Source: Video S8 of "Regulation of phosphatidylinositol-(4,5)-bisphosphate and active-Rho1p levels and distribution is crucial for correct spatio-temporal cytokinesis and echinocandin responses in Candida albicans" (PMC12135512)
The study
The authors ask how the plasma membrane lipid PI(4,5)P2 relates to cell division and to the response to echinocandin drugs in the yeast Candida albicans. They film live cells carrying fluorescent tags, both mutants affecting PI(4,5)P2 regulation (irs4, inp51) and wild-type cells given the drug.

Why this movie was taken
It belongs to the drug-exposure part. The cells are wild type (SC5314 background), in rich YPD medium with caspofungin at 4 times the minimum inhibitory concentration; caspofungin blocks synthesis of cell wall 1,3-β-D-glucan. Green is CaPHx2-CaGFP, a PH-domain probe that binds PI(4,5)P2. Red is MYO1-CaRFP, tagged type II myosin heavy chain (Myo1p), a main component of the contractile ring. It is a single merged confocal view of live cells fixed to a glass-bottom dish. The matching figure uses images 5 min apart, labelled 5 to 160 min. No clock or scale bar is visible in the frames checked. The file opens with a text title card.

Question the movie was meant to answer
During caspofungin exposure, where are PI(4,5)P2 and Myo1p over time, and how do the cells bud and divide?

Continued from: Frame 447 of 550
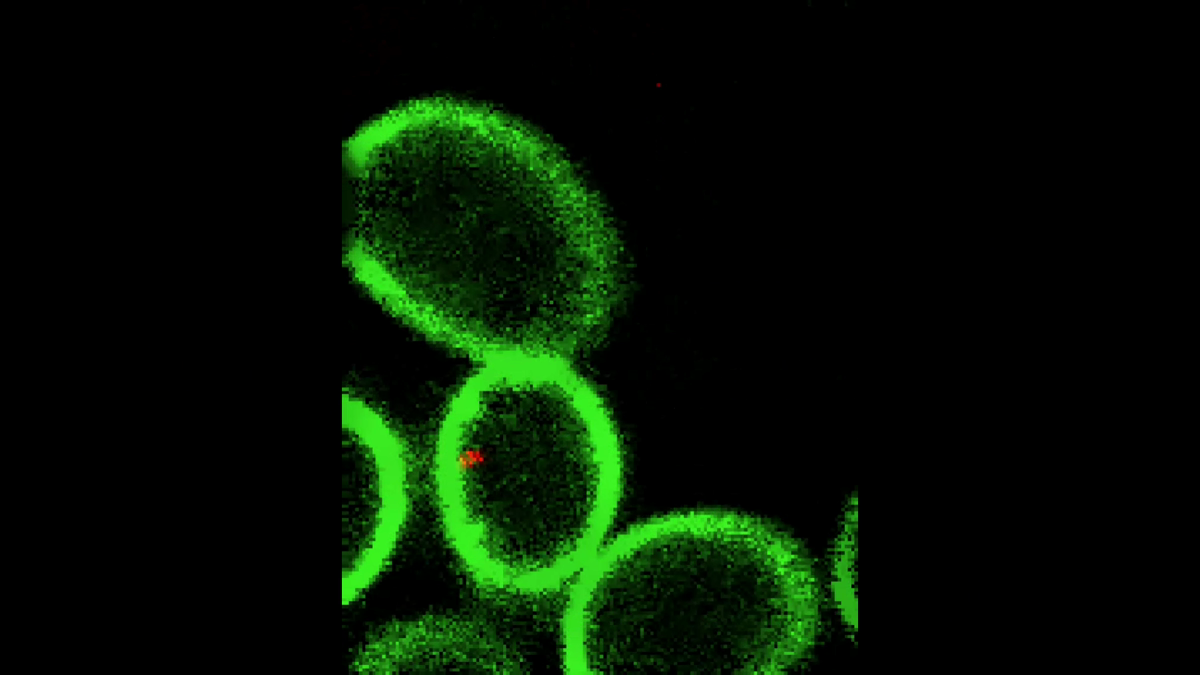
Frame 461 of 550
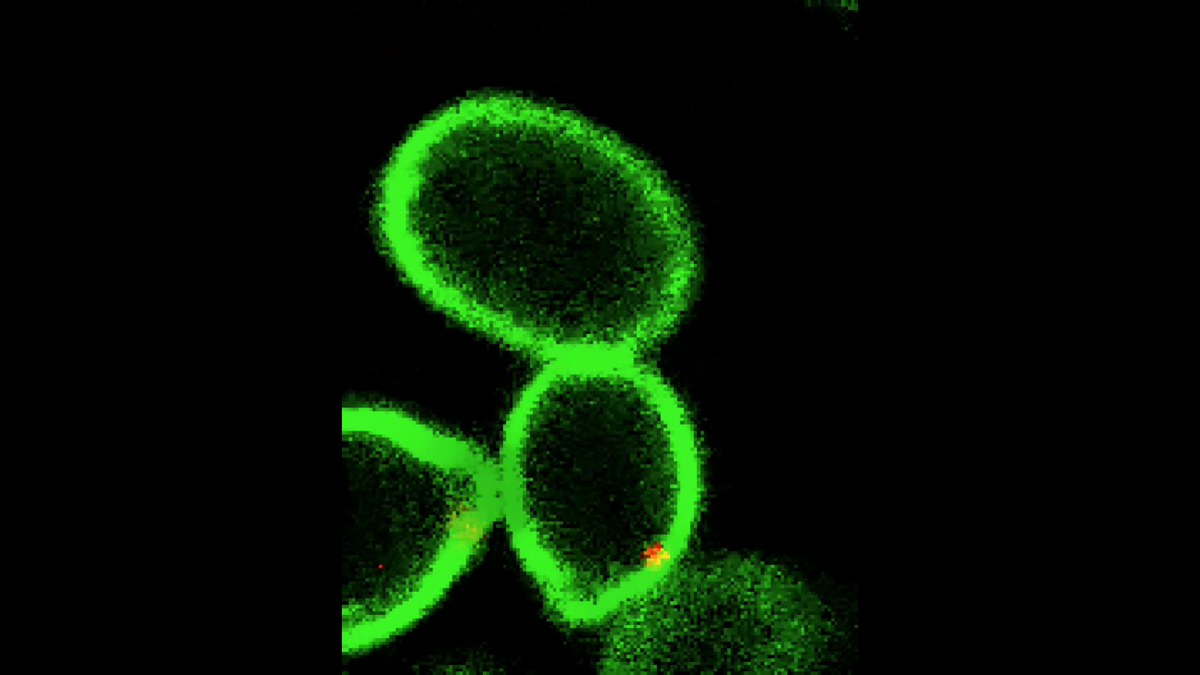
The daughter may be preparing a new growth site at its far end. Myo1p leaves the mid-flank and within one image step a larger cluster lies near the distal end on the opposite side, just inside the rim. One step later it overlaps the PI(4,5)P2-rich membrane, and the adjacent tip has become pointed. This continues the passage from the old neck toward the far pole, where normal wild-type daughters of the study put their next bud. Myo1p on only one side of the point could be half of a new neck ring or a cluster that precedes one. The shape is less certain: the cells shift sharply at the same moment and the daughter looks about 15% wider in a single step, so tilt, a new plane or loss of contact with the right-hand cell could also expose it. Persistent outgrowth would decide.

The left neighbour now shows a tapered pole with faint, diffuse Myo1p on one side, another possible bud site. PI(4,5)P2 still spans the old neck, but mother and daughter remain attached, so membrane closure has not led to visible cell separation.

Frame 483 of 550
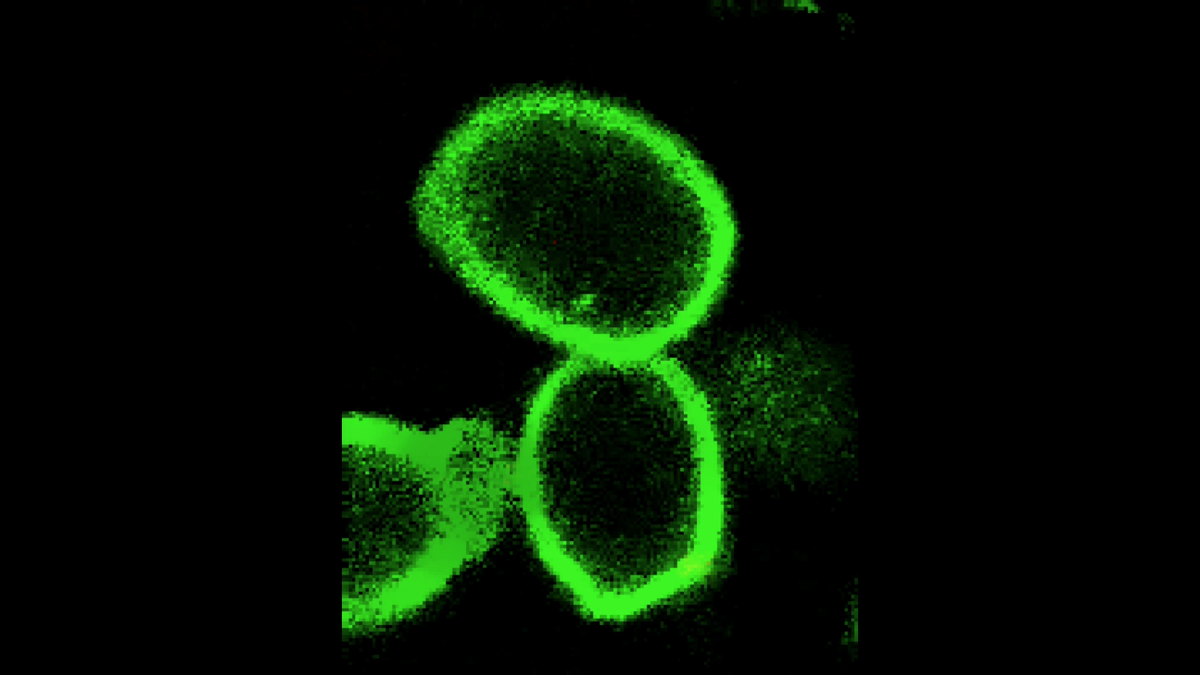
The left neighbour appears to be budding at its tapered pole, with Myo1p arriving before the outgrowth. Its faint Myo1p gives way to a strong cluster on the opposite side of the pole, and the membrane there swells into a shoulder. One image step later the pole carries a broad, diffuse PI(4,5)P2 protrusion and Myo1p is undetectable. Local membrane delivery behind weak new wall could produce this broad-based bulge. Because it is out of focus and the cells have shifted, its neck width and any Myo1p ring remain unresolved.

The bud's distal Myo1p stays at one cortical site but fades into the PI(4,5)P2-rich rim. Its angular tip persists without clear growth, so shape alone was weak evidence for a new bud.

In the mother, PI(4,5)P2 spots appear at different internal positions in successive images, consistent with repeated short-lived foci or one moving structure. Her far pole also becomes diffuse and slightly pointed, perhaps through tilt. PI(4,5)P2 still spans the old neck, and mother and bud remain attached.

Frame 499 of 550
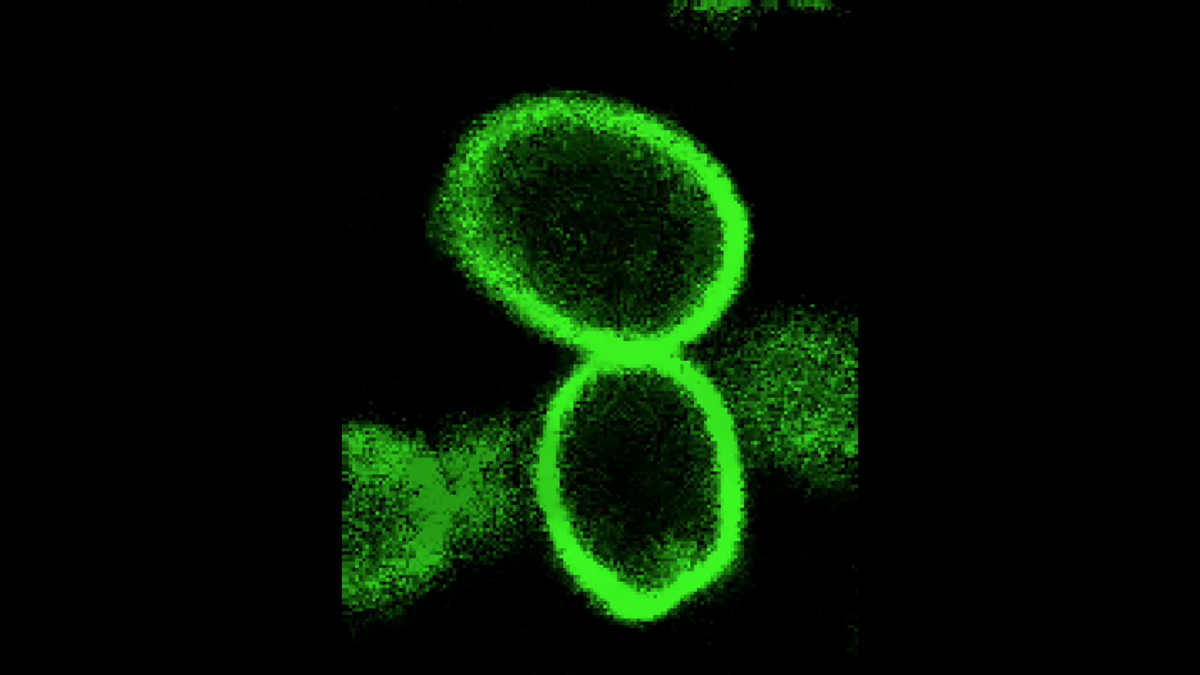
The bud's distal site is changing from a Myo1p cluster to a local inward spread of PI(4,5)P2. Myo1p holds at the same cortical spot for one more image, now at the outer edge of the rim, then becomes undetectable. Meanwhile a diffuse PI(4,5)P2 patch extends from that rim into the bud and widens. Earlier work linked caspofungin to PI(4,5)P2-rich, inward wall and membrane defects, so this may be an early infolding, but membrane sloping through the plane would look similar. The pointed tip has not grown out, further weakening the idea of a new bud there.

The left neighbour's protrusion persists in every image, joined to the cell by a broad, PI(4,5)P2-dense base without detectable Myo1p. That supports budding, but the whole cell is sinking out of focus, so a wide neck or missing ring cannot be concluded.

The mother's internal spot is near a different flank, then gone, again short-lived. PI(4,5)P2 still spans the old neck, and mother and bud remain joined.

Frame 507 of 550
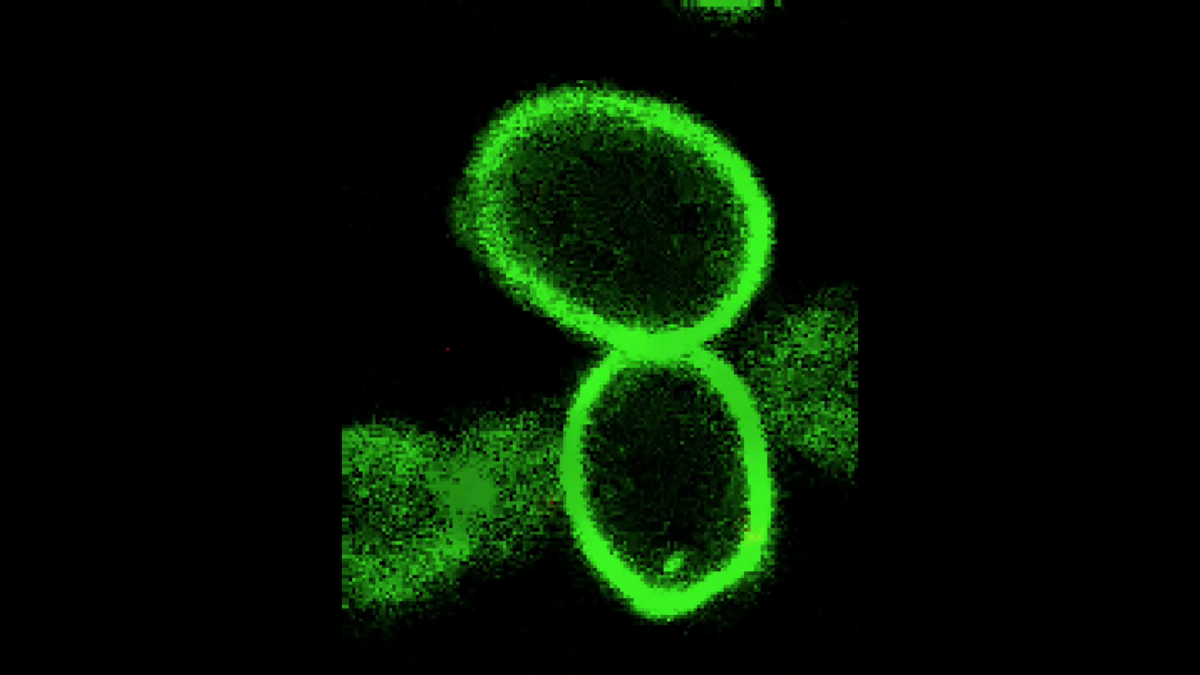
The bud's diffuse PI(4,5)P2 patch has given way, within one image step, to a compact spot just inside its distal membrane. An infolding that narrowed or pinched off an internal structure could do this, as could a membrane fold now cut end-on. Because the spot lies in a sharply focused cell, I trust it more than the earlier diffuse patch, but its connection to the surface is not visible. A faint Myo1p trace overlaps the rim on the bud's distal flank, so Myo1p there may have weakened rather than fully cleared. The bud has still not grown out.

The left neighbour's protrusion now reaches farther toward the bud, with a dense PI(4,5)P2 patch at its base and a barely detectable Myo1p trace near its far end, not at the base. This fits continued budding, but the cell is too far out of focus to judge its neck. PI(4,5)P2 still spans the old neck, and mother and bud remain joined.

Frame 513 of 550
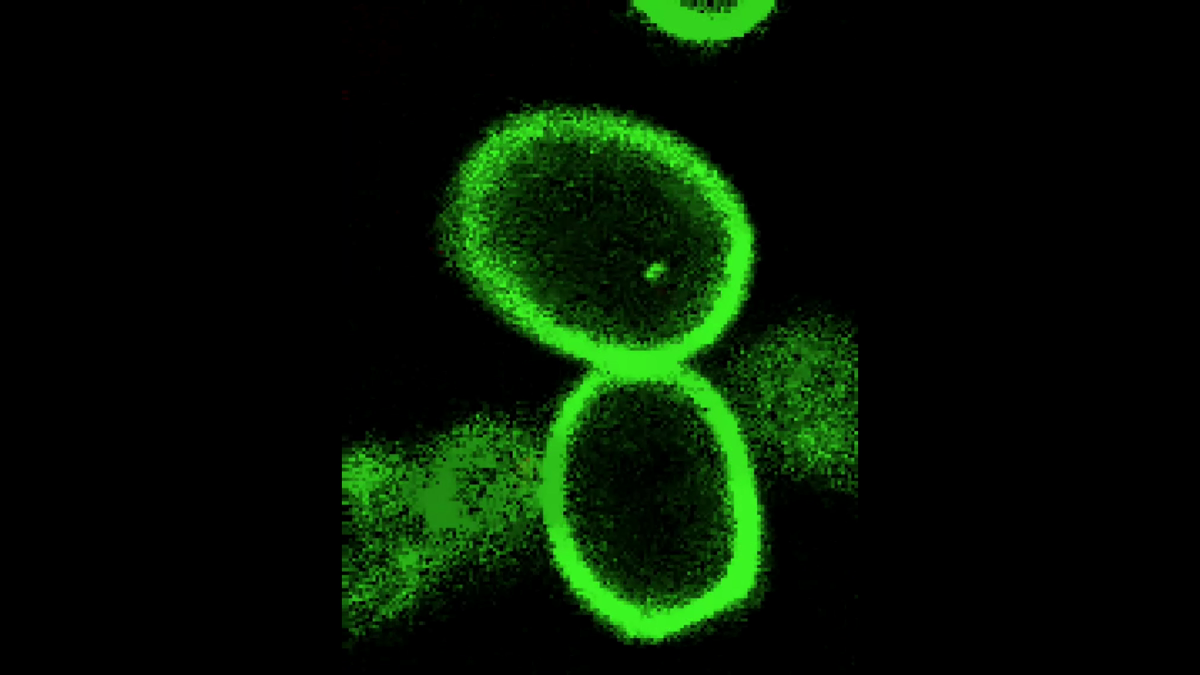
The cells keep forming brief internal PI(4,5)P2 foci without visibly depleting the surface. The bud's distal spot has gone and its membrane there is smooth, while a similar spot appears inside the mother, well away from her rim on the neck side. Mother and bud are probably separate compartments by now, so these are more likely two independent foci than one moving between them. The mother's could be an internalized vesicle or a deep infolding cut in cross-section. The smooth bud membrane argues against my earlier idea of a lasting infolding at that end.

Myo1p is no longer detectable on the bud's distal flank, where an angular corner remains but no bud has grown. A very faint Myo1p trace recurs where the left neighbour's protrusion meets the bud, and could belong to either cell. That protrusion persists with a broad PI(4,5)P2-rich base, still too blurred to show its neck. The old neck remains spanned by PI(4,5)P2, with the two cells attached.

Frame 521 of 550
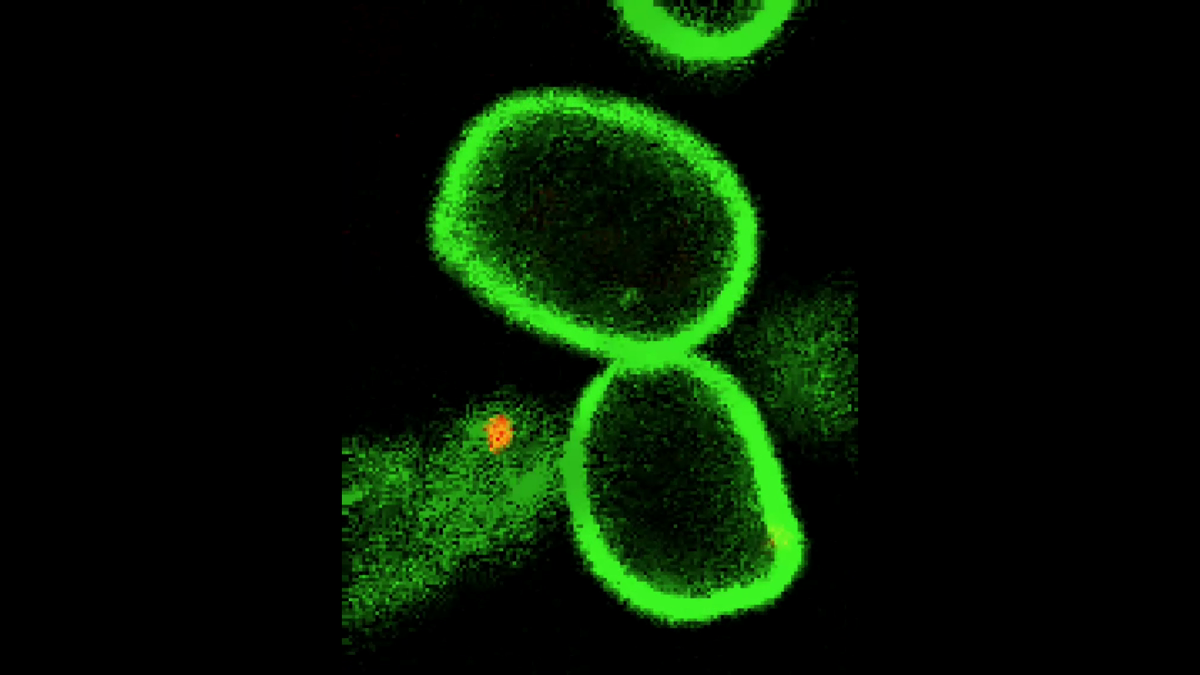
The daughter is probably starting a bud of its own after all, at the distal corner that has stayed angular for several images. That corner now swells into a rounded, broad-based bulge lined by continuous PI(4,5)P2, with a slight indentation on the tip side. A weak Myo1p cluster returns on the opposite side of its base. I was too quick to discount this site: repeated Myo1p there followed by outgrowth is what normal wild-type daughters of the study do, where faint Myo1p also marks the distal site before the bud appears. The choice of site therefore looks ordinary. The pace may not be: the bulge comes about 90 min after the neck closed if images are 5 min apart, and in more than twice as many image steps as in one such wild-type daughter, though the two movies may not share an interval. Slow budding could follow from new wall lacking glucan. One-sided Myo1p could be half of a faint ring, and the daughter has also tilted, which may exaggerate the bulge.

In the left neighbour, a strong, compact Myo1p cluster appears along one flank of its protrusion, set back from the far end. It could be one side of a neck ring or a growth cluster, since that cell's outline remains diffuse.

The mother's PI(4,5)P2 spot is reduced to a faint trace nearer the old neck, again short-lived. Mother and daughter remain attached.

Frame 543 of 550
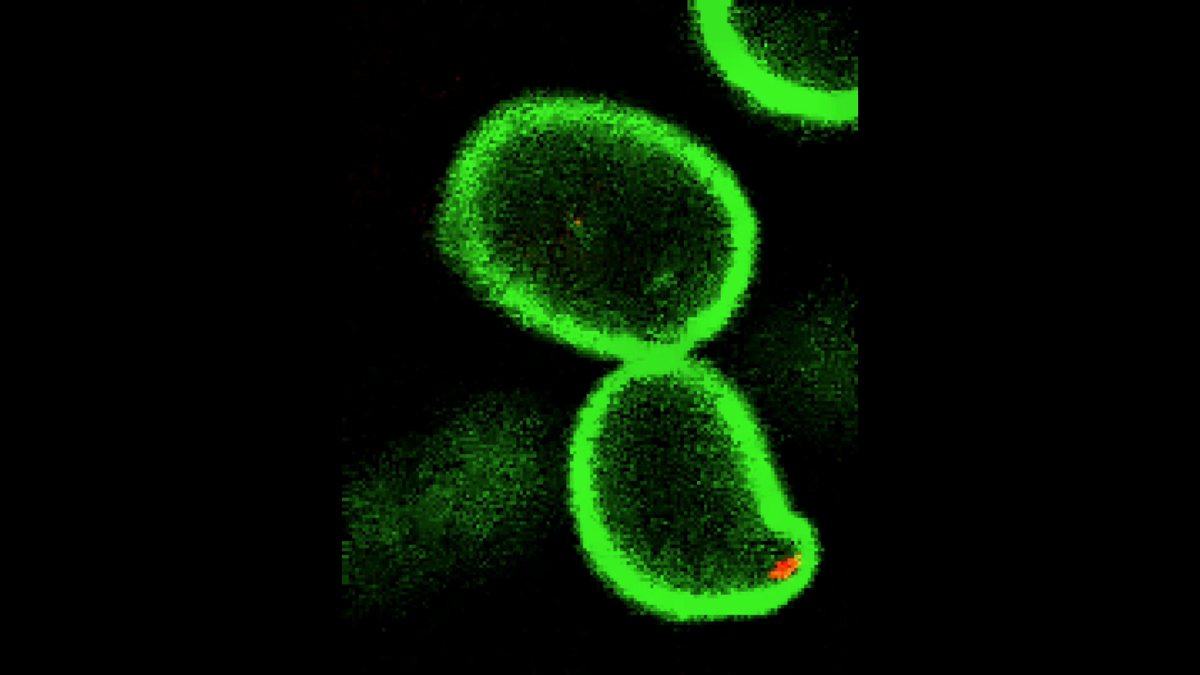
The daughter now has a clearer outgrowth at its distal corner, strengthening the case for new budding under caspofungin. PI(4,5)P2 lines the bulge continuously, and its base stays broadly open, notched only on the side facing the old neck. Myo1p gathers as one compact cluster within the mouth of the bulge. This need not be misplaced: in the study's normal wild-type daughters a bright Myo1p cluster also crosses the mouth of the new bud and enters it, alongside a fainter ring at the base. That base ring is what cannot be seen here, and a weak or tilted one could be missed in this plane. The cluster spreads and dims along with the notch and then both return, so focus or tilt probably causes the alternation, and net growth looks small. The base is wide relative to the bulge, but a bud this young usually is, so a lasting wide neck is not yet shown.

The mother briefly holds two PI(4,5)P2 spots at once, so at least some of her foci are separate structures rather than one moving. The left neighbour loses its strong Myo1p cluster within one image step; its protrusion then briefly shows a rounded PI(4,5)P2 outline, probably the cap of its bud grazing the plane, before blurring again. PI(4,5)P2 still spans the old neck, with no cell separation.

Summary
Budding yeasts normally join membrane delivery, wall growth and Myo1p ring constriction at one neck. The file has no clock; it holds 31 cell images, so if they are 5 min apart and start at the figure's 5 min, times are as follows. At 5–45 min (frames 319–385), a bud grows by more than a third in width on an oval mother, with an open neck carrying faint, intermittent Myo1p and a brighter Myo1p cluster near the bud tip. At about 50 min (frame 387), Myo1p at the neck is a single speck and PI(4,5)P2 spans the gap. Membrane closure then persists, but the cells stay attached. From about 60 to 120 min, a Myo1p cluster in the daughter lies at the closed neck, then along its flank and at its distal end. At about 140 min (frame 521), a broad-based outgrowth forms there, with Myo1p in its mouth by frame 543. Most PI(4,5)P2 remains peripheral, with brief internal foci. Budding and ingression thus continued under caspofungin.

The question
The movie answers partly. PI(4,5)P2 stays mainly at the plasma membrane, is dense at the closed neck (frames 387–543), and forms transient internal foci (333, 363–401, 438, 468–543). It builds no large neck patch like that in the companion caspofungin movie of the same markers. Myo1p is often away from necks, but so it is in the wild-type cells that the study shows as normal: a bright cluster sits at the bud tip, visits the neck at division, passes along the daughter's flank and enters her next, distal bud. Location alone is therefore weak evidence of mislocalization. The better candidate for a defect is the weak, patchy neck Myo1p, though one confocal plane and a different tag and display limit that comparison. The first neck, a little under half the bud's width, is not clearly wider than in those cells; the second has a wide base but may simply be young or tilted. Faulty bud-site choice is not shown, because the normal daughter also budded distally. No cell here is filmed before or without the drug, so caspofungin cannot be assigned as the cause.

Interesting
1. The daughter's Myo1p appears to follow the normal route, neck to flank to distal bud (401–543), but slowly: the bulge comes 18 image steps after neck closure, against 8 after loss of the neck band in one normal daughter. Wall stress may delay repolarization rather than misdirect it. Confidence: moderate for the route, low for the delay, since sampling may differ. Test: fast z-stacks of Myo1p with Cdc42-activity and actin markers, with and without caspofungin, at one interval.

2. The daughter makes a visible outgrowth (521–543) while her larger mother makes none after closure. In *Saccharomyces*, mothers usually rebud first. Older-cell arrest is possible, but the mother's diffuse far pole could hide a bud. Confidence: low, one pair. Test: track many pairs in three dimensions with Cdc42-activity and nuclear reporters.

3. The right-hand cell's Myo1p cluster lasts through many images, then fades without a growing bud (357–431). The site may be abandoned when new wall cannot support growth. Confidence: low to moderate, because tilt may conceal it. Test: image active Cdc42 and exocyst in z-stacks, then wash out caspofungin or use an echinocandin-resistant *FKS1* mutant and ask whether such sites complete budding.

